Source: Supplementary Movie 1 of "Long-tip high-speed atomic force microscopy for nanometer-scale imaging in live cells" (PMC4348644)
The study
The authors attach a very long (about 3 µm), thin carbon tip to a soft cantilever of a high-speed atomic force microscope, and use it in tapping mode to film the surface of living mammalian cells and cultured neurons in warm (32–34 °C) imaging solution, with and without drugs or ligands.

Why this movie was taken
It films the leading edge of a living COS-7 cell. Left panel: control, before the drug. Right panel: after cytochalasin D (20 ng/mL), an inhibitor of actin polymerization. The two panels are separate recordings placed side by side, each with a clock running from 0 to 890 s, 10 s per frame. The images are surface topography, not fluorescence: the black-to-orange-to-white scale shows height, with brighter taken as higher by the usual convention (no height scale is given). The cell expressed mEGFP only so that it could be located; that signal is not shown. Scale bar 2 µm; each panel is about 10 µm wide.

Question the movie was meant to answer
What do the cell edge and surface do over time, and does this depend on actin polymerization?

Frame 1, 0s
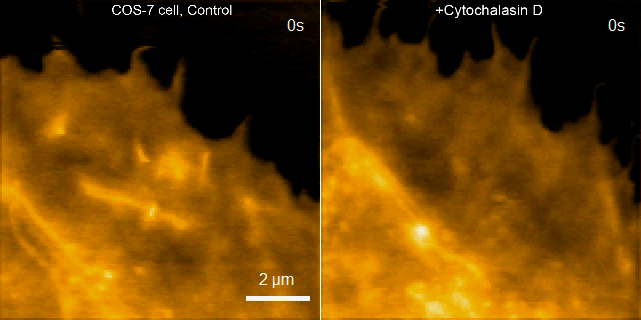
A COS-7 cell pushes its margin outward with a thin, actin-filled sheet. In such cells, filaments grow at their barbed ends against the membrane, while myosin and membrane tension drive the network rearward; the balance between them sets whether the edge advances, ruffles or retracts. Bundled actin forms filopodia, and thicker contractile bundles run through the lamella behind. Cytochalasin D caps barbed ends, so it tests which movements need new filament growth; 20 ng/mL (about 40 nM) is a low dose that probably suppresses assembly without dismantling every existing bundle.

At the start, the control cell's low peripheral sheet ends in concave arcs between tapered spikes, which could be filopodia or retraction fibres still anchored to the glass. Its upper surface carries short, raised folds and one ridge several micrometres long, probably dorsal ruffles or membrane lifted over a bundle; whether they move will separate these. Taller linear ridges mark the thicker cell interior, probably over stress fibres.

The drug-treated cell still has a spread sheet and spikes, so its architecture has not collapsed, but its sheet is smoother, with few sharp folds. That fits reduced ruffling, though one frame cannot show motion, and the two regions may differ anyway.

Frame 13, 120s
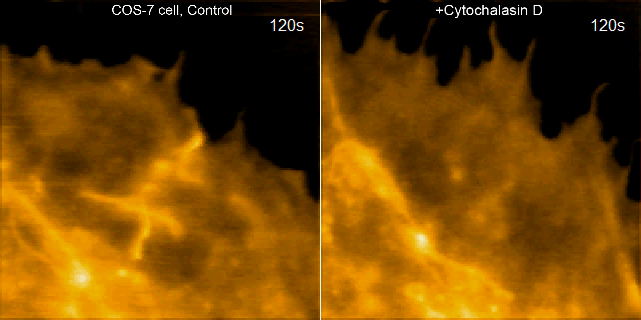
The control cell is running two processes at once: its margin advances while folds on its upper surface travel inward. The edge gains roughly half a micrometre or more on its flank, and near two neighbouring spikes new membrane spans the gap, leaving a small enclosed hole by 100 s. Barbed-end assembly probably drives this spreading. Meanwhile the inner end of one short fold slides about 1.4 µm toward the cell body in the first minute before the fold flattens; a second reaches the long ridge, and a branch extends inward beyond it. That direction and speed fit ruffles carried by retrograde flow. The long ridge barely shifts, favouring a stable bundle over a ruffle. One raised patch instead heightens, then extends outward to the edge, so local assembly or membrane lifting probably adds to the flow.

The cytochalasin-treated cell keeps its spikes, which only bend slightly, and forms no travelling folds. Its sheet nevertheless recedes between them: two notches deepen by 0.2–0.3 µm, and the peak on its thick inner ridge slides inward by nearly 0.2 µm. The spikes hardly shift, so drift of the whole cell under the tip is unlikely; residual contraction probably draws back sheet that is no longer replenished. Advance and ruffling therefore seem to need filament growth, although regional differences remain possible.

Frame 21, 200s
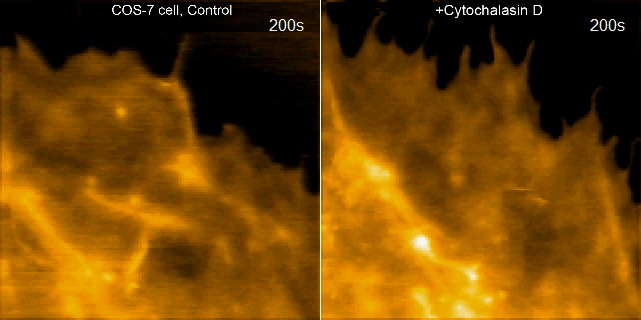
The control cell is remodelling its edge locally rather than advancing as one front. The membrane-spanned hole fills by about 130 s, and the concave flank below the longest spike then fills out, which fits barbed-end assembly in the sheet. Nearby, a neighbouring spike shortens into a blunt lobe, and a pointed projection farther along drifts sideways by roughly 0.8 µm, so protrusion and withdrawal coexist.

On the upper surface, the raised patch loses its link to the long ridge by 150 s and condenses into a compact mound. Its thin outer fold swings to lie along the flank. The mound then stays put, so inward flow does not carry every raised structure; adhesion or local tension may hold it. The long ridge persists, still favouring a bundle, while its branch reaches farther inward. A fixed dot rises from 170 s, perhaps a small actin focus or a vesicle beneath the membrane.

The cytochalasin-treated cell again forms no travelling folds, but its surface keeps creeping inward: the inner ridge and a small surface dot each move about 0.1 µm, and the notches deepen slightly between spikes that stay in place. In fibroblasts given cytochalasin D, contraction between adhesion sites was proposed to curve the edge inward (PMC5299216), and the same may happen here.

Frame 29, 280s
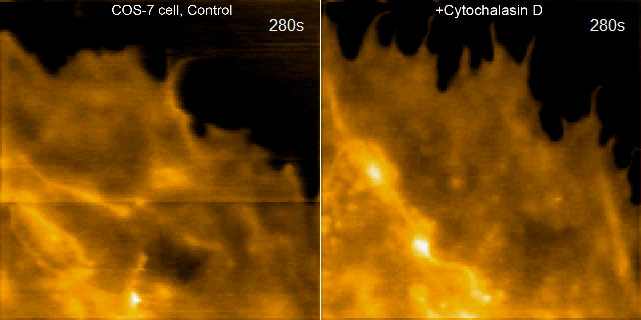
The control cell rebuilds its raised network while part of its margin gives way. The mound sends an arm inward from 210 s, which joins the long ridge and its branch by 240 s, then detaches by 250 s. By 270 s the ridge has lost nearly 2 µm of its outer end while a thin extension reaches toward the interior. A bead beside the ridge stays put, so this looks like local flattening and growth rather than the whole ridge sliding. I called the ridge a stable bundle; this turnover makes a dorsal fold, or a dynamic bundle lifting membrane, more likely. The branch also shrinks to a stub, and the small dot fades by about 240 s.

Below the longest spike, the flank withdraws roughly 0.4 µm into a concave arc and the spike curves. Tension probably outweighs assembly there, while the neighbouring lobe broadens.

The cytochalasin-treated cell builds no comparable folds and extends nowhere, but withdrawal continues slowly: its notches deepen by a further 0.06 µm or so and the inner ridge slides inward by about 0.1 µm as its peaks change height. Blocked assembly thus seems to stop extension without stopping the inward pull.

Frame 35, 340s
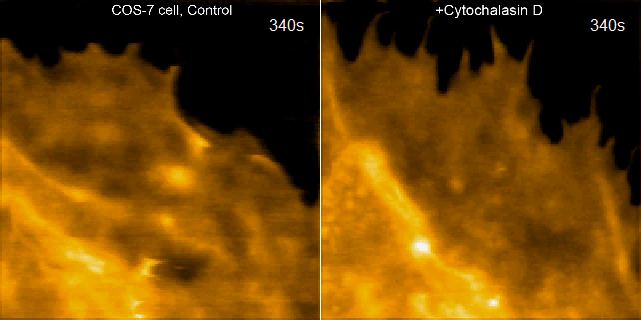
The control cell seals a gap in its margin, then raises the membrane just behind it. Beside the base of the longest spike, the notch closes around a small hole by 290 s and fills by about 310 s, consistent with local barbed-end assembly. A pointed fold then heightens there. Farther along, a small projection withdraws and the smoothed edge gains a raised rim from about 330 s. Both could be new ruffles where protruding membrane fails to hold to the glass, though adhesion is not visible here.

Behind the edge, the mound becomes more compact and stays put while the long ridge keeps fading at its outer end. The bead that had stayed put now travels about 1 µm, roughly parallel to the margin, and stops by about 330 s at the end of a faint curved fold, well clear of the branch stub; movement along that fold or reshaping of its crest could explain this.

The cytochalasin-treated cell keeps its spikes, and its notches deepen by less than 0.1 µm. Its inner ridge loses one peak and becomes more even, so slow height redistribution probably needs little new filament growth.

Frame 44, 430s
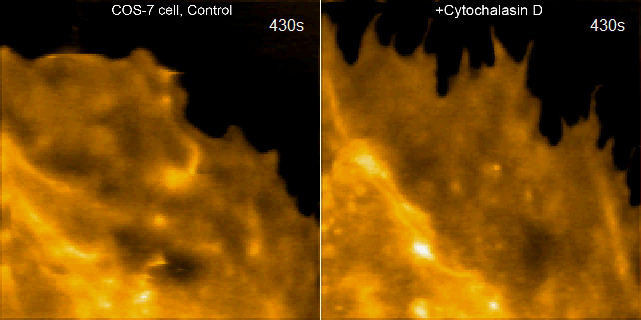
The control cell fills one gap between spikes while giving up sheet elsewhere and leaving its older raised folds behind a newer margin. Between 400 and 410 s, sheet fills the gap of about 1 µm between two neighbouring spikes, probably by barbed-end assembly, while the spikes themselves shorten; by 420 s they have merged into a smooth front about 2 µm long, whose straight outline lies along the scan lines and so is uncertain. The longest spike shortens to a raised stub, then low membrane spreads about half a micrometre past its flank, leaving two raised points along the former edge. Farther along, the raised rim flattens, the margin becomes scalloped, and the far flank draws back by roughly half a micrometre, so advance is local and spread area does not grow overall.

The pointed fold near the flank holds until 400 s, then bends inward and meets the mound by 430 s while the edge moves beyond it. This supports a ruffle folding back, perhaps helped by retrograde flow. The mound itself stays put, and the long ridge keeps losing its outer end.

The cytochalasin-treated cell keeps its spikes, with only slight further deepening of the notches. Its inner ridge narrows and redistributes its peaks, and small surface dots change, so residual contractility or membrane traffic probably continues without comparable protrusion.

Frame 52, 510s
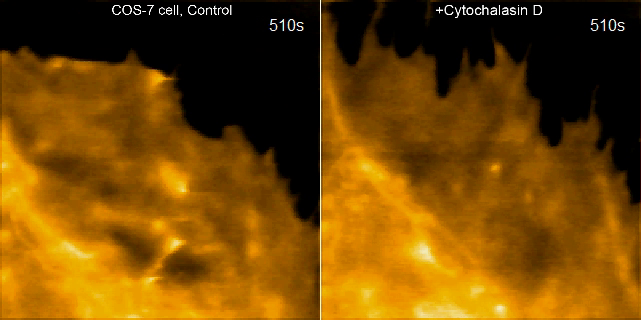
The control cell lets part of its new margin fall back while it builds a fold farther inside. The lobe that filled the gap between spikes retreats slightly along its front and by more than half a micrometre at its corner, leaving a small spike. From about 500 s, a raised point forms at that corner and the lobe's straight front lifts into a raised lip. Tension and rearward flow probably exceed assembly there, and the lifted edges could be starting ruffles.

The fold running from flank to mound sinks away by 500 s, while the mound remains, so the fold was transient and the mound is the more persistent structure. Between two low areas of the surface, a short stub lengthens into a ridge about 1.4 µm long, its outer end extending toward the margin. Outward growth argues against simple carriage by retrograde flow; local assembly or membrane buckling is likelier.

The cytochalasin-treated cell changes its margin by less than 0.1 µm, yet its inner ridge shifts peaks, grows a shoulder and splays a thin side branch from 470 s. Such reshaping probably needs contractility or intracellular movement more than new filaments. The broader brightening behind it may partly reflect height levelling.

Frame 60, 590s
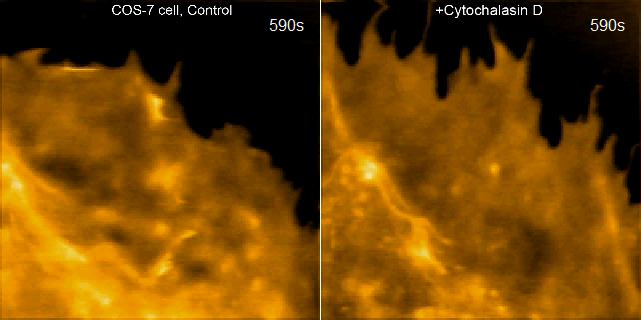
The control cell draws its starting ruffle inward as the margin around it gives way. The raised point at the lobe's corner moves about 0.9 µm toward the cell body in 80 s and stretches into a short, angular fold. The sheet beside it sinks into a concave notch, while a spike lengthens slightly past the old corner. The lip along the lobe's straight front stands tallest near 550 s and sinks back about 0.3 µm with the edge. This fits membrane lifting and folding back with retrograde flow; the spike could combine filopodial growth with an anchored edge left behind. Farther in, the short ridge extends another half micrometre outward while its inner half becomes beaded, so opposite motions coexist on one surface. The mound flattens and spreads but stays in place.

The cytochalasin-treated cell holds its margin. Its inner ridge gathers height into a compact peak, its shoulder disappears, and its side branch shortens from about 2 to 1 µm. Residual contraction could bunch existing bundles beneath the membrane. At 590 s two thin strands stand out between the peaks, but the broad brightening behind them vanishes in that same 10 s, probably by height levelling, so part of the change may be contrast.

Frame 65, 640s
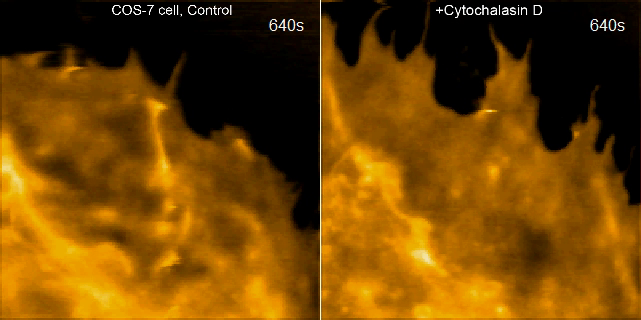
The drug-treated cell abruptly loses part of its margin and does not rebuild it. Between 590 and 600 s, the sheet and small spikes beside a narrow notch disappear, leaving a bay about 1.6 µm wide; a neighbouring notch widens in the same frame. By 640 s the bay's floor has sunk another 0.2 µm. Such a snap fits stored tension pulling membrane back after adhesions fail. However, a scan disturbance crosses the 600 s frame at about the level of the bay's floor, and one torn side curls up, so the tip may well have dislodged weakly held sheet. Either way, the lack of refilling supports blocked assembly. The inner ridge's two strands are no longer distinct, partly because height levelling returns, and its compact peak spreads into a broader lobe, perhaps as tension redistributes.

The control cell extends its short angular fold inward to about 2 µm, reaching the mound by about 630 s. Its outer end barely moves, so the fold lengthens rather than sliding whole, probably through flow plus new assembly or buckling. The deeper short ridge bends, then breaks into a stub and a fading arc. A small raised rim also lifts at the neighbouring margin by 640 s, perhaps another ruffle.

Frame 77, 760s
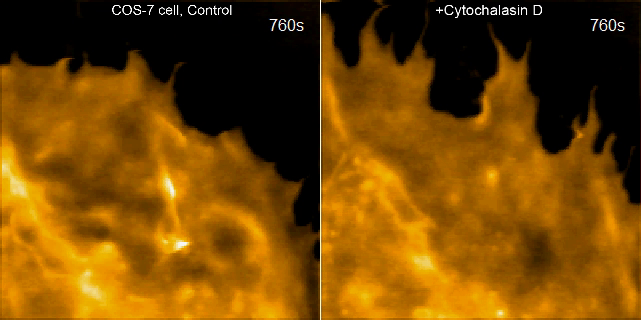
The control cell gathers its raised folds toward a zone a few micrometres behind its margin. The angular fold's highest part shifts about 0.6 µm inward, its inner tip extends farther and its outer end flattens, so it now shifts inward overall instead of only lengthening. The mound can no longer be separated from it. A fragment ahead also moves inward from 680 s, while the deeper stub heightens and shifts roughly 0.4 µm outward. They meet by about 740 s, and the fold's tip reaches them by 760 s. Inward flow meeting contractile or locally assembling actin could pile membrane up there. Nearby, a curved ridge closes further around a low patch about 1.3 µm across, perhaps a small circular ruffle; no engulfment is visible. A new oblique fold appears along the flank from 740 s, as the raised rim on the neighbouring margin flattens.

The cytochalasin-treated cell does not refill its bay, which instead recedes by a further 0.1 µm at its floor and about 0.3 µm at one corner, while the spikes stay in place. The bay's torn-looking side raises a lip by 700 s that subsides by 760 s, probably slack membrane curling. Its inner ridge slides about 0.2 µm inward and separates into two strands, suggesting surviving bundles still rearrange under tension.

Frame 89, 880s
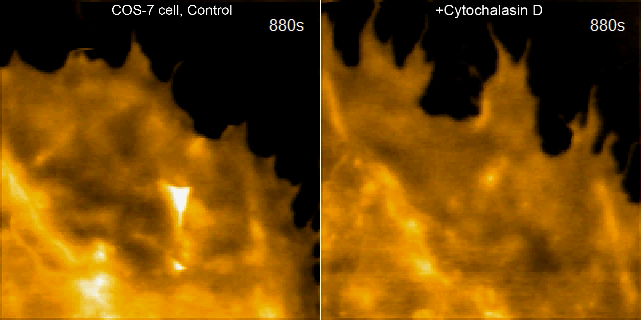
The control cell raises its gathered folds into one tall, narrow flap behind the margin. From 780 to 800 s the inner peak stretches outward beside the fold, and by about 820 s the two merge. The crest then broadens and shifts outward by roughly 1 µm between 800 and 880 s, while a small inner point creeps inward. Local assembly or compression of slack membrane explains this better than inward flow alone. The flap's flat, scan-aligned top may reflect the tip bending or poorly tracking it. The curved ridge partly flattens and its low patch fills in, so a circular ruffle probably subsided, without visible engulfment. At the margin, one spike lengthens by about half a micrometre beside newly concave edges.

The cytochalasin-treated cell still does not refill its bay, which widens by about 0.3 µm on one side between 860 and 880 s. A scan-line disturbance crosses that level at 860 s, so tip dislodgement of weakly held sheet remains possible. Its ridge strands merge again, so surviving bundles rearrange without producing ruffles.

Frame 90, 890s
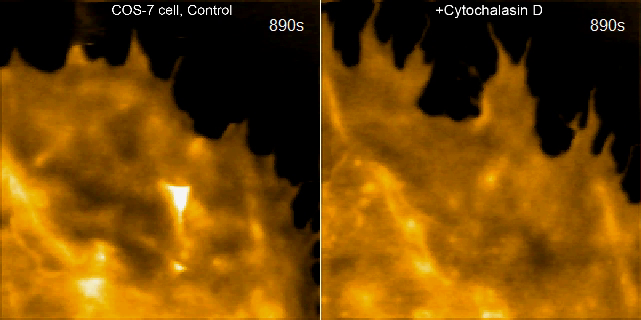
The control cell holds its tall flap almost unchanged over these last 10 s. Its crest and inner point stay in place, so the outward shift has paused, or is too slow to show in one frame. At the margin, a blunt projection sharpens into a small raised point, perhaps a starting ruffle or filopodium. Beside the flap's inner end, a diffuse swelling looks more compact, but one frame cannot establish an actin focus.

The cytochalasin-treated cell keeps its spikes and its unfilled bay, with no clear further loss, while its inner ridge keeps its strands and peaks.

Across the recordings, the control cell repeatedly advances, retreats and folds its surface, whereas the treated cell only gives ground: its notches deepen between standing spikes, its inner ridge slides about 1.1 µm inward in total, and lost sheet is not regrown. Edge renewal and ruffling therefore probably need new barbed-end assembly, while existing bundles and tension can still reshape the cell and draw its surface inward. Filaments and adhesions were not imaged, and one region per condition limits that conclusion.

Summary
A spread COS-7 cell keeps its thin edge by balancing filament growth at the membrane against rearward flow and tension, with spikes acting as anchor points or filopodia. The control cell remodels its edge locally: sheet spans gaps and seals holes (to 130 s, 290–310 s) and fills a gap of about 1 µm between spikes (400–410 s), while other stretches retreat (250–280 s and 340–590 s). Its spread area in view rises by nearly 3 µm² to about 330 s and is lost again by about 600 s, so there is little net advance. Its surface folds slide inward early (0–60 s), a long ridge shortens (250–430 s), and an angular fold grows inward (510–640 s), meets other folds (about 740–760 s) and becomes a tall flap by 880 s.

The cytochalasin-treated cell makes no comparable travelling folds or regrowth. Its sheet recedes between standing spikes: two notches deepen by about 0.6 and 0.4 µm between 0 and 510 s, while its inner ridge and small surface dots slide inward (the ridge by about 1.1 µm over the movie). A bay opens at 590–600 s, never refills, and enlarges further by 880 s. The inner ridge rearranges throughout, so residual contractility or membrane movement probably continues.

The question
The movie answers this partly. The control cell protrudes, retracts and ruffles (0–60, 400–430, 510–640 and 740–880 s), and over 100 s its edge sweeps about 2 µm². The treated edge sweeps about 0.6 µm² before its bay opens, with hardly any lasting gain; it withdraws slowly between its spikes (0–510 s), loses sheet suddenly (600 s) and does not regrow it (600–890 s). Protrusion and ruffling therefore probably depend on actin polymerization, whereas withdrawal, slow inward sliding and ridge rearrangement seem to need it less. A companion recording after washout supports this: the edge re-advances by several tenths of a micrometre within 540 s, and tall folds rise again from about 200 s. Still, actin was not imaged, each condition has one region, no vehicle control is shown, and the tip may have dislodged the lost sheet.

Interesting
1. Treated sheet recedes between standing spikes before the bay opens, and the surface behind slides inward at about 1 nm/s. The control surface creeps at a similar speed, so this motion seems distinct from the faster ruffling. In 3T3 fibroblasts, cytochalasin D at 20 nM or more slows beads on the cell surface, and contraction between adhesion sites was proposed to curve the edge inward (PMC5299216). I am fairly sure of the recession, because the spikes hardly shift, but unsure of the cause. The snap coincides with a scan disturbance at the bay's floor, so the tip may have triggered it. Labelling paxillin, inhibiting myosin with blebbistatin, and varying tapping force would test this.

2. Folds in the control cell converge from opposite directions (680–760 s), then build a flap that shifts outward by about 1 µm. Flow may meet a zone of contraction or assembly that piles membrane up. The convergence is clear, but the mechanism is a guess and the flap's flat top may be distorted by the tip. Simultaneous actin speckle and myosin imaging would separate these.

3. The treated cell's inner ridge repeatedly splits and merges while ruffling is absent. Surviving bundles may slide or contract beneath the membrane, though organelles could also move it, and changes near 590–600 s partly reflect height levelling. I am moderately sure of the reshaping and unsure of its source. Correlating height with labelled actin, myosin and microtubules, then inhibiting myosin, would distinguish them.

